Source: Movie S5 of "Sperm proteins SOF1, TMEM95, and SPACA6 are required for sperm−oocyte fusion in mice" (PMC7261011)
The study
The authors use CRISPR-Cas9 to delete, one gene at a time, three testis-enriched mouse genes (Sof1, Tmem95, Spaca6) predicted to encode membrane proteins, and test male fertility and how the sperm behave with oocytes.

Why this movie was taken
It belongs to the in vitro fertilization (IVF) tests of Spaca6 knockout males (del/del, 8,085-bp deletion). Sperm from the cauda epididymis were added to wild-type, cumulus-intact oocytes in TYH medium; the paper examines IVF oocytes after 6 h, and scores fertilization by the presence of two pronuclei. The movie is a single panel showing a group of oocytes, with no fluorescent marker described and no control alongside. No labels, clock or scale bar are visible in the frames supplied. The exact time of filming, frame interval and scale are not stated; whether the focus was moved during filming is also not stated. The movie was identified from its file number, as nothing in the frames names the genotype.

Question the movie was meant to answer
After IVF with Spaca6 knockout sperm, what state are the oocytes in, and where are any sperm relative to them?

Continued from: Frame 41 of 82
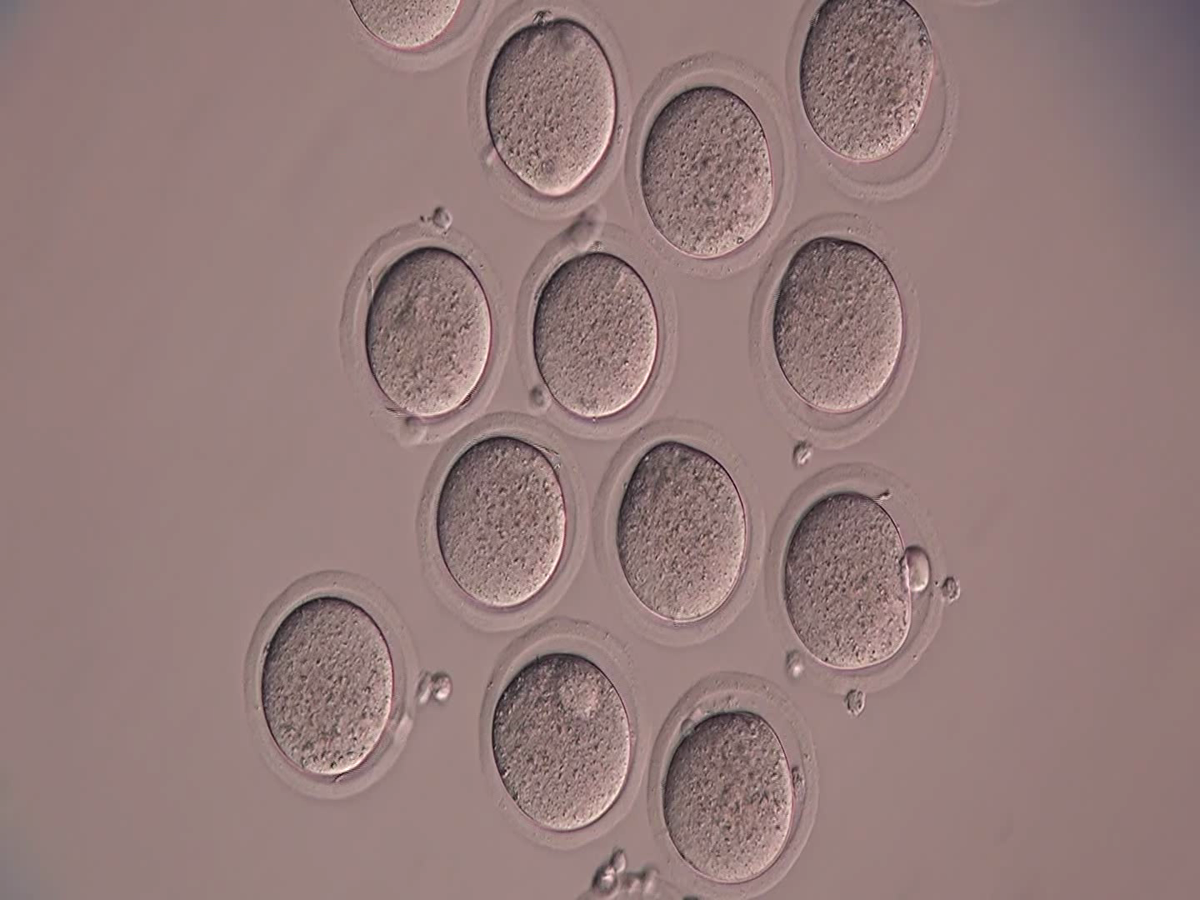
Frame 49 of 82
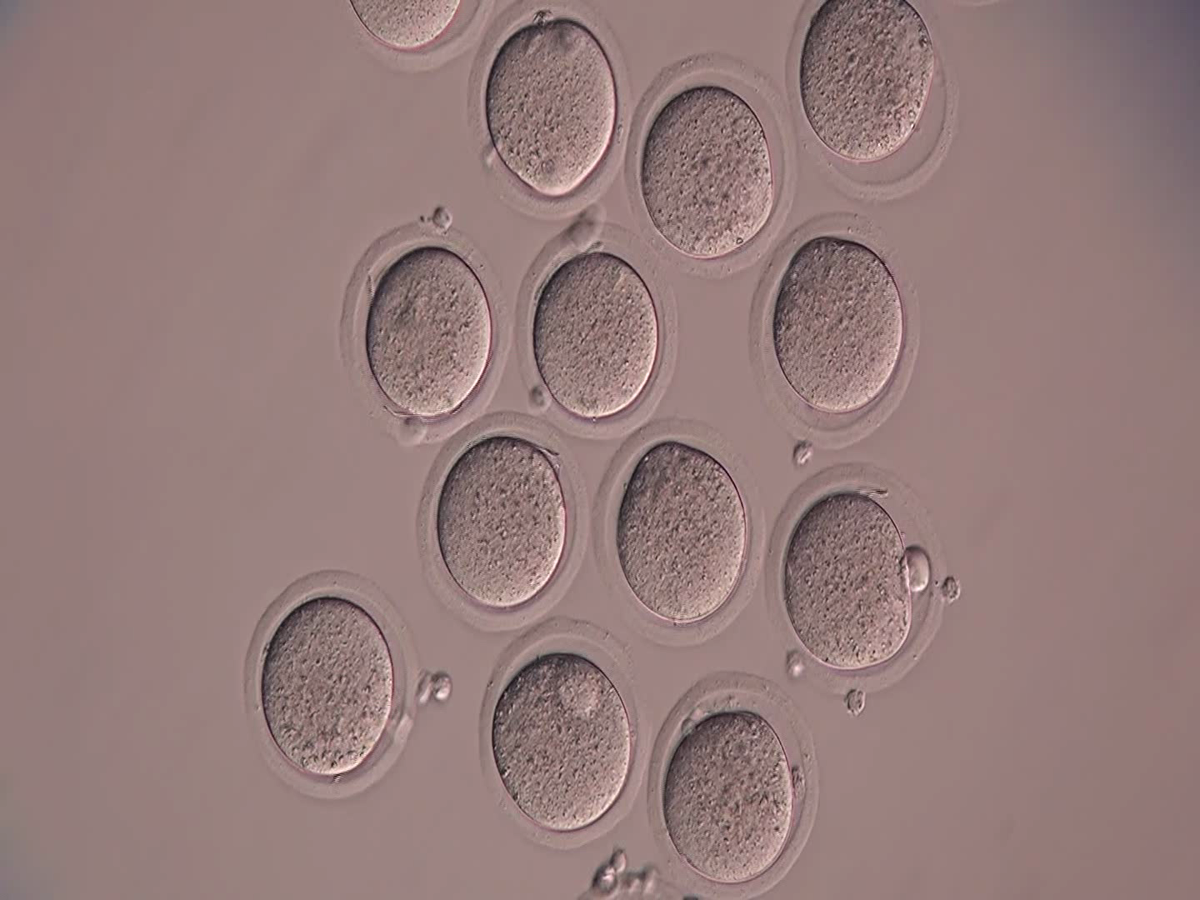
Sperm probably go on beating in the perivitelline space, and the eggs they accompany keep turning in different directions. The third-row egg at the edge and the outer second-row egg nearest to it each move about 2° counterclockwise. The second-row egg at the other end and the last egg of the lower group move about 1° clockwise. Eggs without visible sperm stay still, which ties the turning to the sperm and not to flow.

Beside the egg with the rounded body, the flagellum alternates between a short, sloping mark and a longer, flatter line, its outer end still close to the same spot. In the third-row egg, the strands merge into a single dark line beside the membrane. Above the middle second-row egg, the flagellum swings over to lie on the counterclockwise side. At the outer second-row egg, fine lines lie along both the upper and lower margins, and the lower ones become longer and more distinct.

Those two sites could belong to two sperm, but one could also account for both. A mouse sperm is about 120 µm long, more than the diameter of an egg, so inside the zona its tail must curve round the cell. Only the parts crossing the focal plane show as slivers, so slivers cannot be counted as sperm. No egg gains a pronuclear pair.

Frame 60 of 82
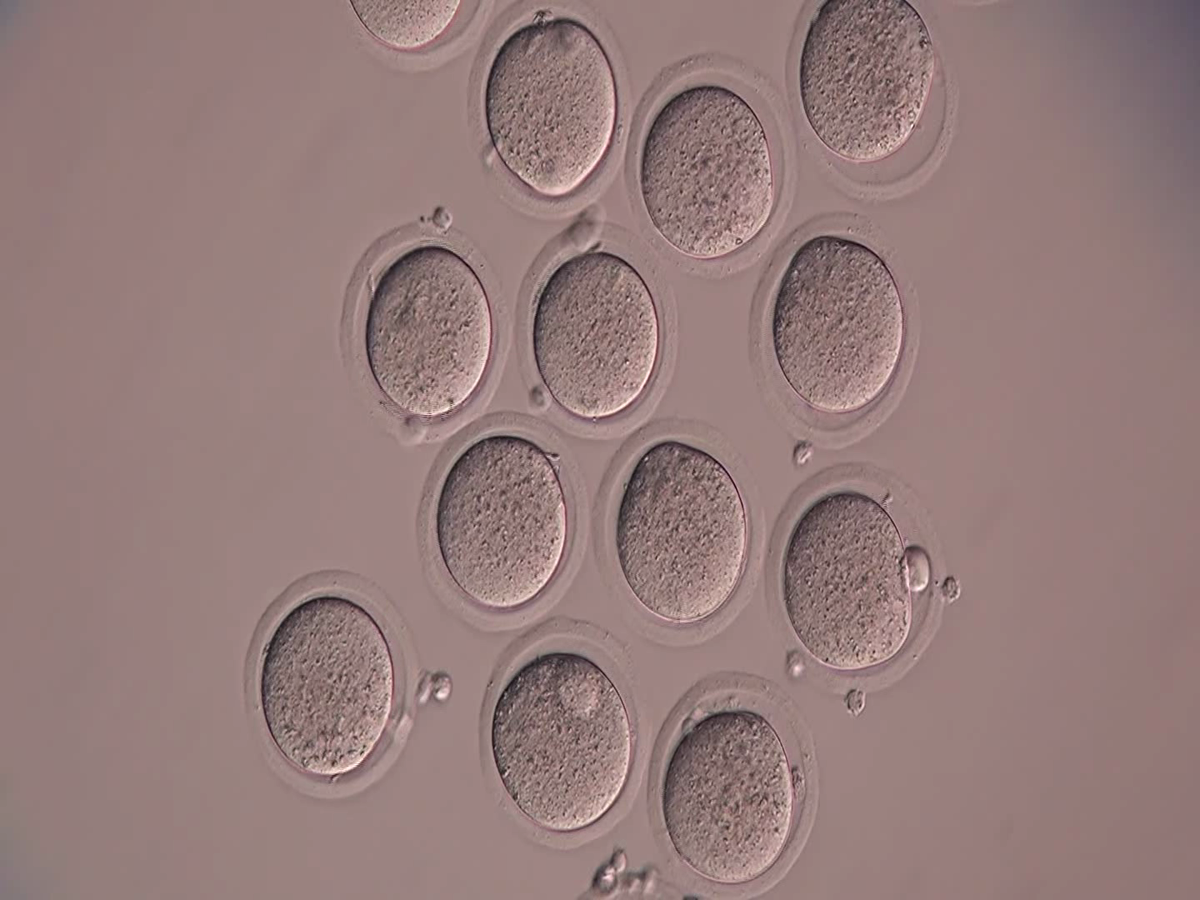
Sperm probably keep beating inside the zona, hard enough to keep several eggs turning. The middle second-row egg rocks back by about 1.5° counterclockwise after its flagellum has come to lie on that side. The third-row egg adds about 2°, reaching some 17° since the movie began, and the second-row egg at the far end turns about 2.5° clockwise. Beside the egg with the rounded body, the flagellum passes between flatter and steeper angles and ends as a short, steep mark. In the third-row egg, the line shortens to a compact mark.

Flagellar beating depends on dynein motors supplied with ATP, so these sperm are still making energy. If they are the Spaca6 knockouts, failure to fuse is hard to blame on immotility, although normal vigour cannot be judged without a control.

The third-row egg's surface has slid roughly 12 µm, for an egg 80 µm across, past a sperm whose outer end has hardly moved. That end is therefore held by the zona or the narrow space, not fixed to the egg membrane. A head elsewhere could still be bound.

The rounded body does not settle the egg's state: a first polar body belongs to an arrested egg, a second to an activated one. No pronuclear pair appears.

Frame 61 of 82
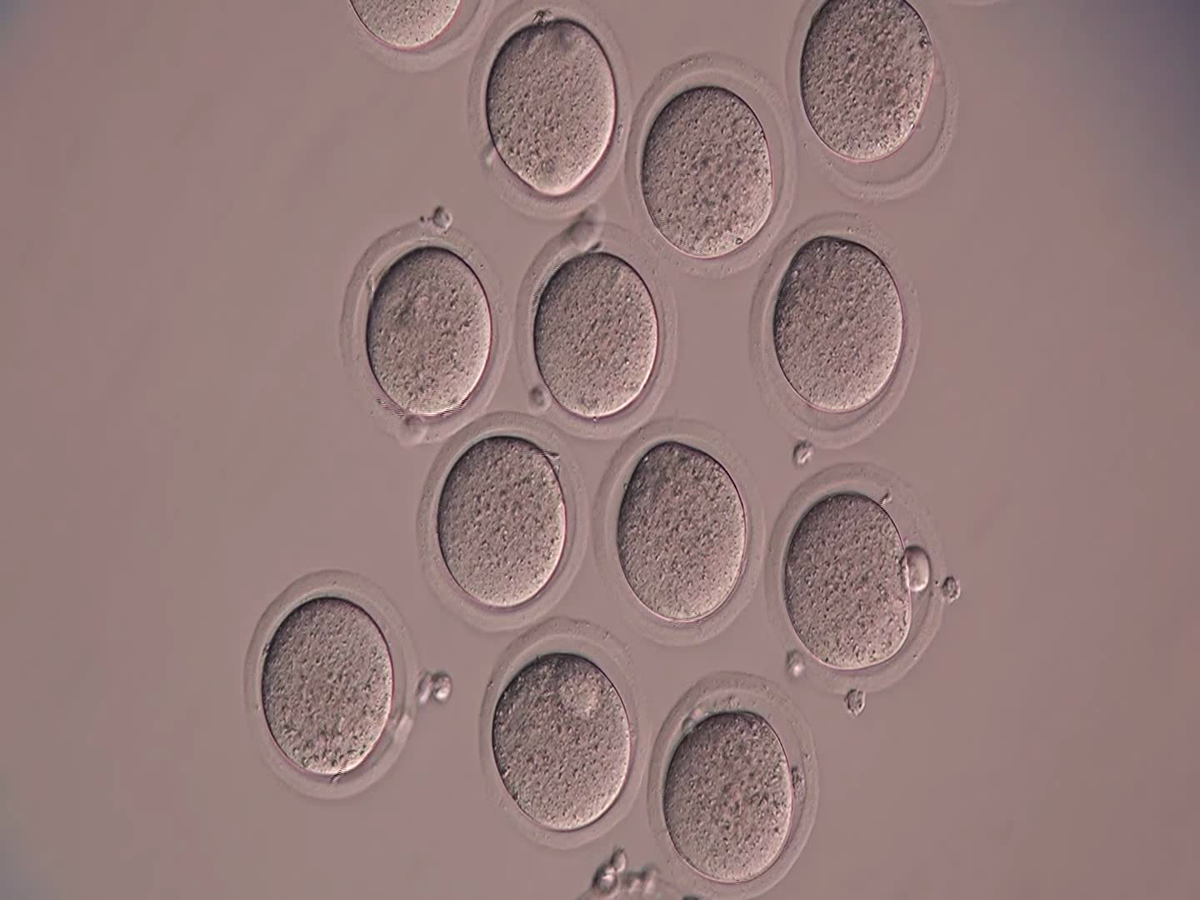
The probable sperm inside the zona keep beating over this single step, and the eggs neither turn measurably nor otherwise change. In the third-row egg at the edge of the group, the compact mark stays in place, with only a few fine lines at its inner end. Along the lower margin of the outer second-row egg, faint parallel lines persist and shift. Beside the egg with the rounded body, the short mark changes shape slightly but stays at its usual site.

Closely spaced lines need not be several tails, because one fast flagellum can be recorded at more than one position in a blended video frame. Sets of strands therefore cannot be counted as sperm. What remains supported is continued motility between zona and egg membrane; fusion is not seen, and binding is still unresolved.

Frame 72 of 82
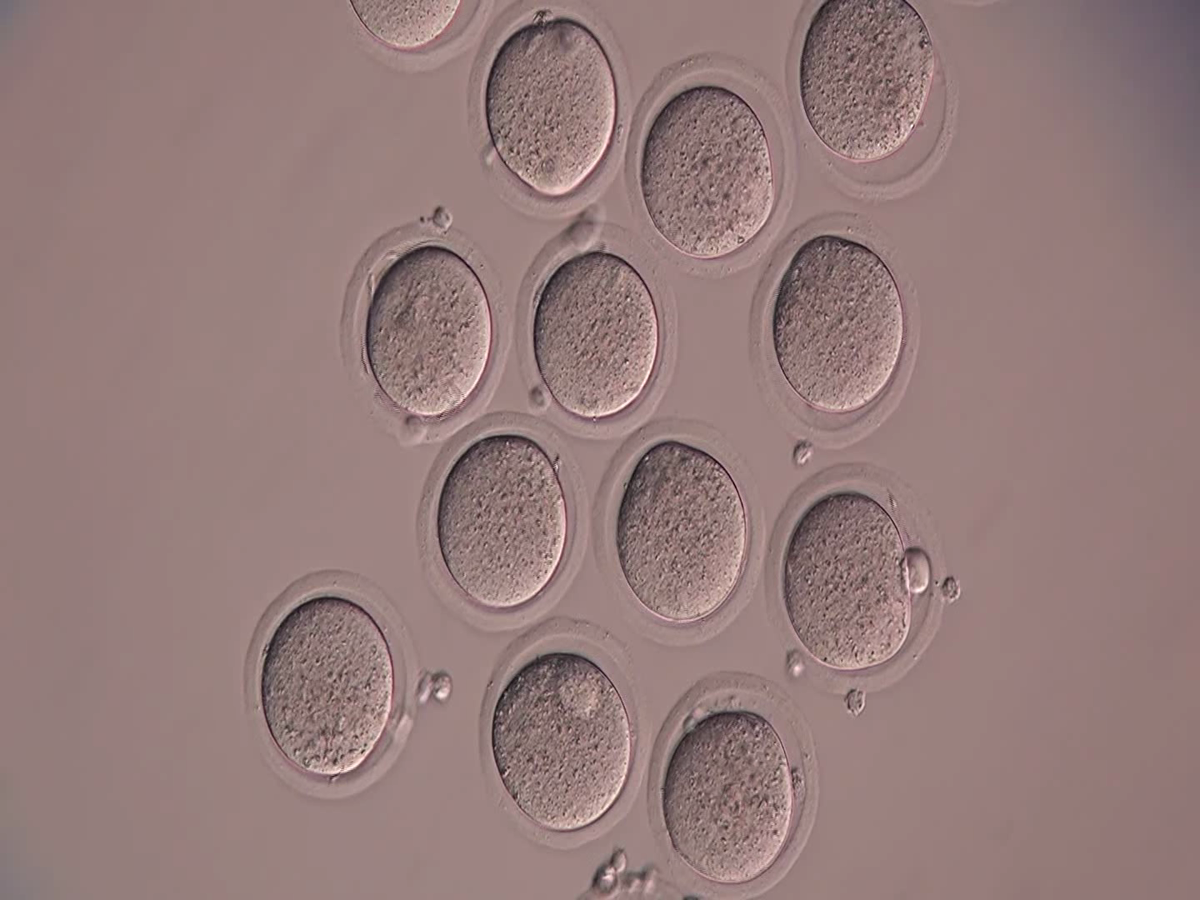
The flagellum beside the egg with the rounded body swings right over, from the side away from that body to the side facing it, while its outer end stays near the zona. This egg, which had crept counterclockwise, now turns back by about 1° clockwise, following the flagellum. The middle second-row egg had rocked with its flagellum in the same way, which strengthens the view that beating sperm push the eggs.

In the third-row egg, the mark swings from flat to steep. Its outer end holds its place and its inner end moves along the egg's rim, so the sperm pivots at the zona side; the egg's counterclockwise turn slows. At the outer second-row egg, the lower lines fade while a fine line travels along the upper margin and down the outer upper side. This fits a long tail bending round the egg or a sperm swimming round it.

After normal fertilization, late sperm slide round the egg without adhering, whereas in unfertilized eggs sperm heads adhere to the membrane (PMC12894720); one travelling strand cannot say which applies here. Structure prediction places SPACA6 with IZUMO1, TMEM81, egg JUNO and CD9 in one complex (PMC11052572). Its loss could therefore leave motile sperm outside the membrane. These frames fit that idea but cannot separate failed binding from failed fusion. No pronuclear pair appears.

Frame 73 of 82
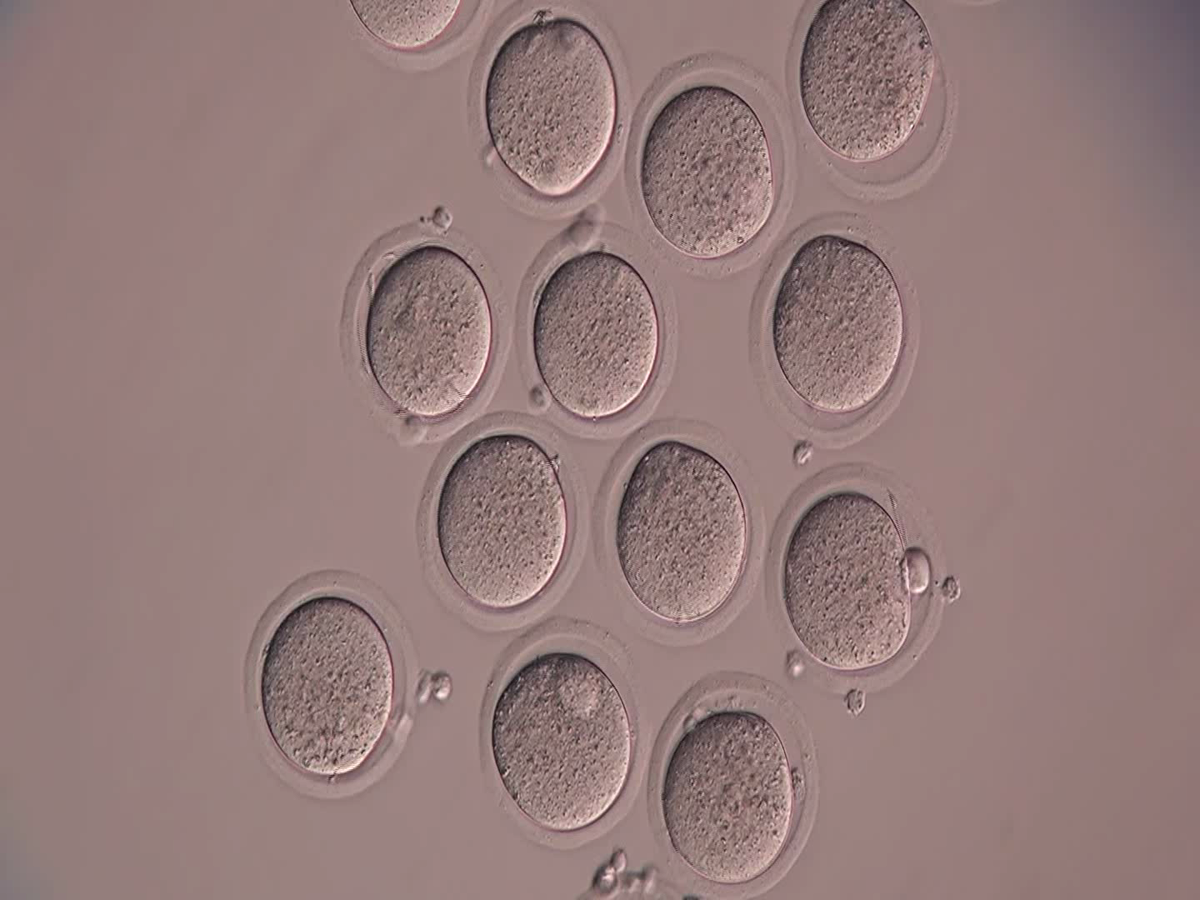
The probable sperm beside the egg with the rounded body is still moving its flagellum inside the zona, while the eggs stay unchanged over this single step. Its strands, already lying on the side of the rounded body, become longer and clearer, running from the usual outer point down along the egg's edge almost to that body. The strands meet at the outer point, so it could be a hairpin bend in the tail pressed against the zona, and my earlier suggestion that the head lies there is less secure. The head could instead be nearer the egg.

If the rounded body is a polar body, the site itself may matter: in mouse eggs, the membrane over the meiotic spindle lacks microvilli and CD9 and has little JUNO (PMC10450504), and sperm rarely fuse there. That could contribute to non-fusion at this egg, but not readily at the others.

The third-row mark opens into a small fork, consistent with beating. No pronuclear pair appears.

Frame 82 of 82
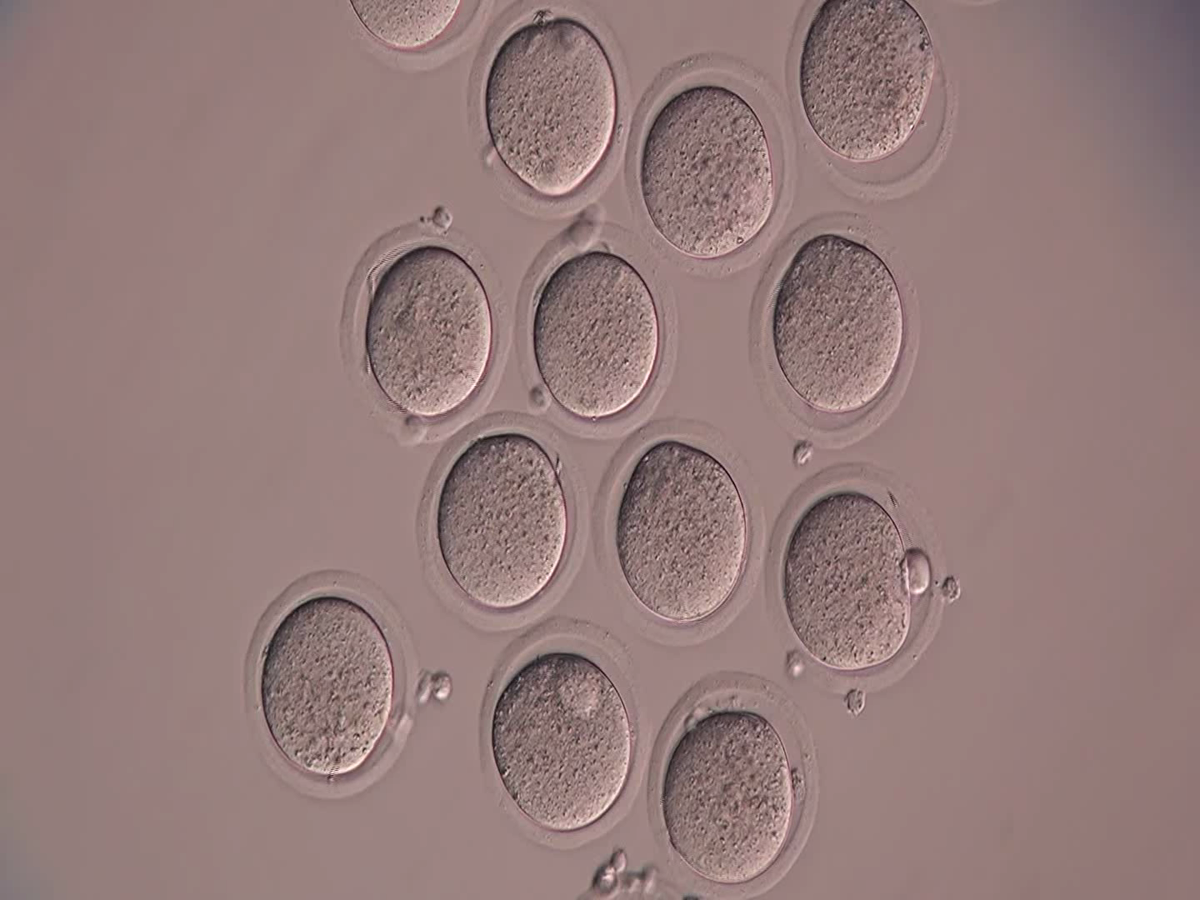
At the end of the movie, sperm probably still beat between the zona and the egg membrane, and several eggs are still being turned, but none shows a visible activation response. The second-row egg at the far end and two lower eggs move another 1.5 to 2°. In the third-row egg, the small fork becomes a longer, steeper line beside the rim. With its flagellum no longer lying along the surface on the counterclockwise side, this egg has stopped turning after nearly 20° in all. Above the middle second-row egg, the flagellum swings clockwise again and the egg rocks about 1° with it. Around the outer second-row egg, fine lines end as a longer curved strand, as expected of a flagellum bending round the cell. Beside the egg with the rounded body, the strands fade to a compact mark at the outer point.

Zona passage without visible incorporation places the probable block at the egg membrane. Spaca6-null sperm do not fuse even with zona-free eggs, although their IZUMO1 relocates normally (PMC7093486), and SPACA6 is reported not to matter much for binding (PMC7295574). This would favour a fusion defect over loss of adhesion, but these frames cannot show that. The smooth area stays single, and no egg shows a clear pronuclear pair, though one focal plane could miss some.

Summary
Fertilization needs a sperm to cross the zona pellucida, bind the egg membrane and fuse, after which the egg resumes meiosis and forms two pronuclei. Here the sperm probably complete the first step and stop before incorporation, yet they beat hard enough to turn the eggs inside their zonae.

From frame 1 to 82, slivers between zona and egg membrane swing, lengthen and shorten as beating flagella would. The third-row egg at the edge of the group turns counterclockwise by about 19° by frame 72, then stops. The second-row egg at the far end and one lower egg turn 6 to 8° clockwise, mostly after frame 41, another lower egg turns about 5° counterclockwise, and the outer second-row egg goes first clockwise and then counterclockwise. The zonae measured around turning eggs and the eggs without visible sperm stay still, so neither drift nor flow explains it. No head is resolved. No egg visibly divides, extrudes a polar body or gains a pronuclear pair. Only frame numbers are known, so the beat rate and turning speed are not.

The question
The movie answers this partly. The eggs look intact and mostly unactivated, with no clear pronuclear pair from frame 1 to 82. Probable live sperm lie in the perivitelline space of at least six eggs: all three of the second row, both end eggs of the third row, and the lower egg set apart from the group. This places the probable block at the egg membrane. The movie cannot separate failed binding from failed fusion, and one focal plane could miss pronuclei or misplace a sperm lying above the egg. Without a wild-type control, or a known time after insemination, it cannot by itself attribute the block to SPACA6 loss.

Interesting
First, sperm turn the eggs. In the middle second-row egg, the cell rocks by 1 to 2° toward whichever side its flagellum lies, reversing when the flagellum swings over (frames 13 to 36, 49 to 60, 73 to 82), and the egg with the rounded body reverses likewise in frames 61 to 72. I am fairly sure of the link and less sure how force is passed on. The turning is not a mark of SPACA6 loss alone, since eggs with Tmem95-null sperm in the same study also turn. Eggs with wild-type sperm, before and after fusion, would show whether it marks unfused sperm.

Second, some flagella swing about a nearly fixed point. In the third-row egg, the surface slid about 13 µm past this point, so the point is held by the zona or the narrow space, not by the egg membrane. The head could be there, or elsewhere and bound. Labelled sperm heads imaged in three dimensions, and binding counts on zona-free eggs, would separate these.

Third, several eggs seem to hold sperm inside the zona. The block to further entry may never form because no fusion triggers cortical granule release. This is tentative, as I could not count sperm per egg. Counting labelled perivitelline sperm over time, and testing ZP2 cleavage, with control sperm alongside, would test it.

Fourth, one lower egg keeps a single smooth, round area throughout and does not turn. It could be a granule-poor zone around the spindle, a lone pronucleus after spontaneous activation, or a vacuole, and I cannot choose among these. DNA and spindle staining, focal stacks and eggs cultured without sperm would distinguish them.

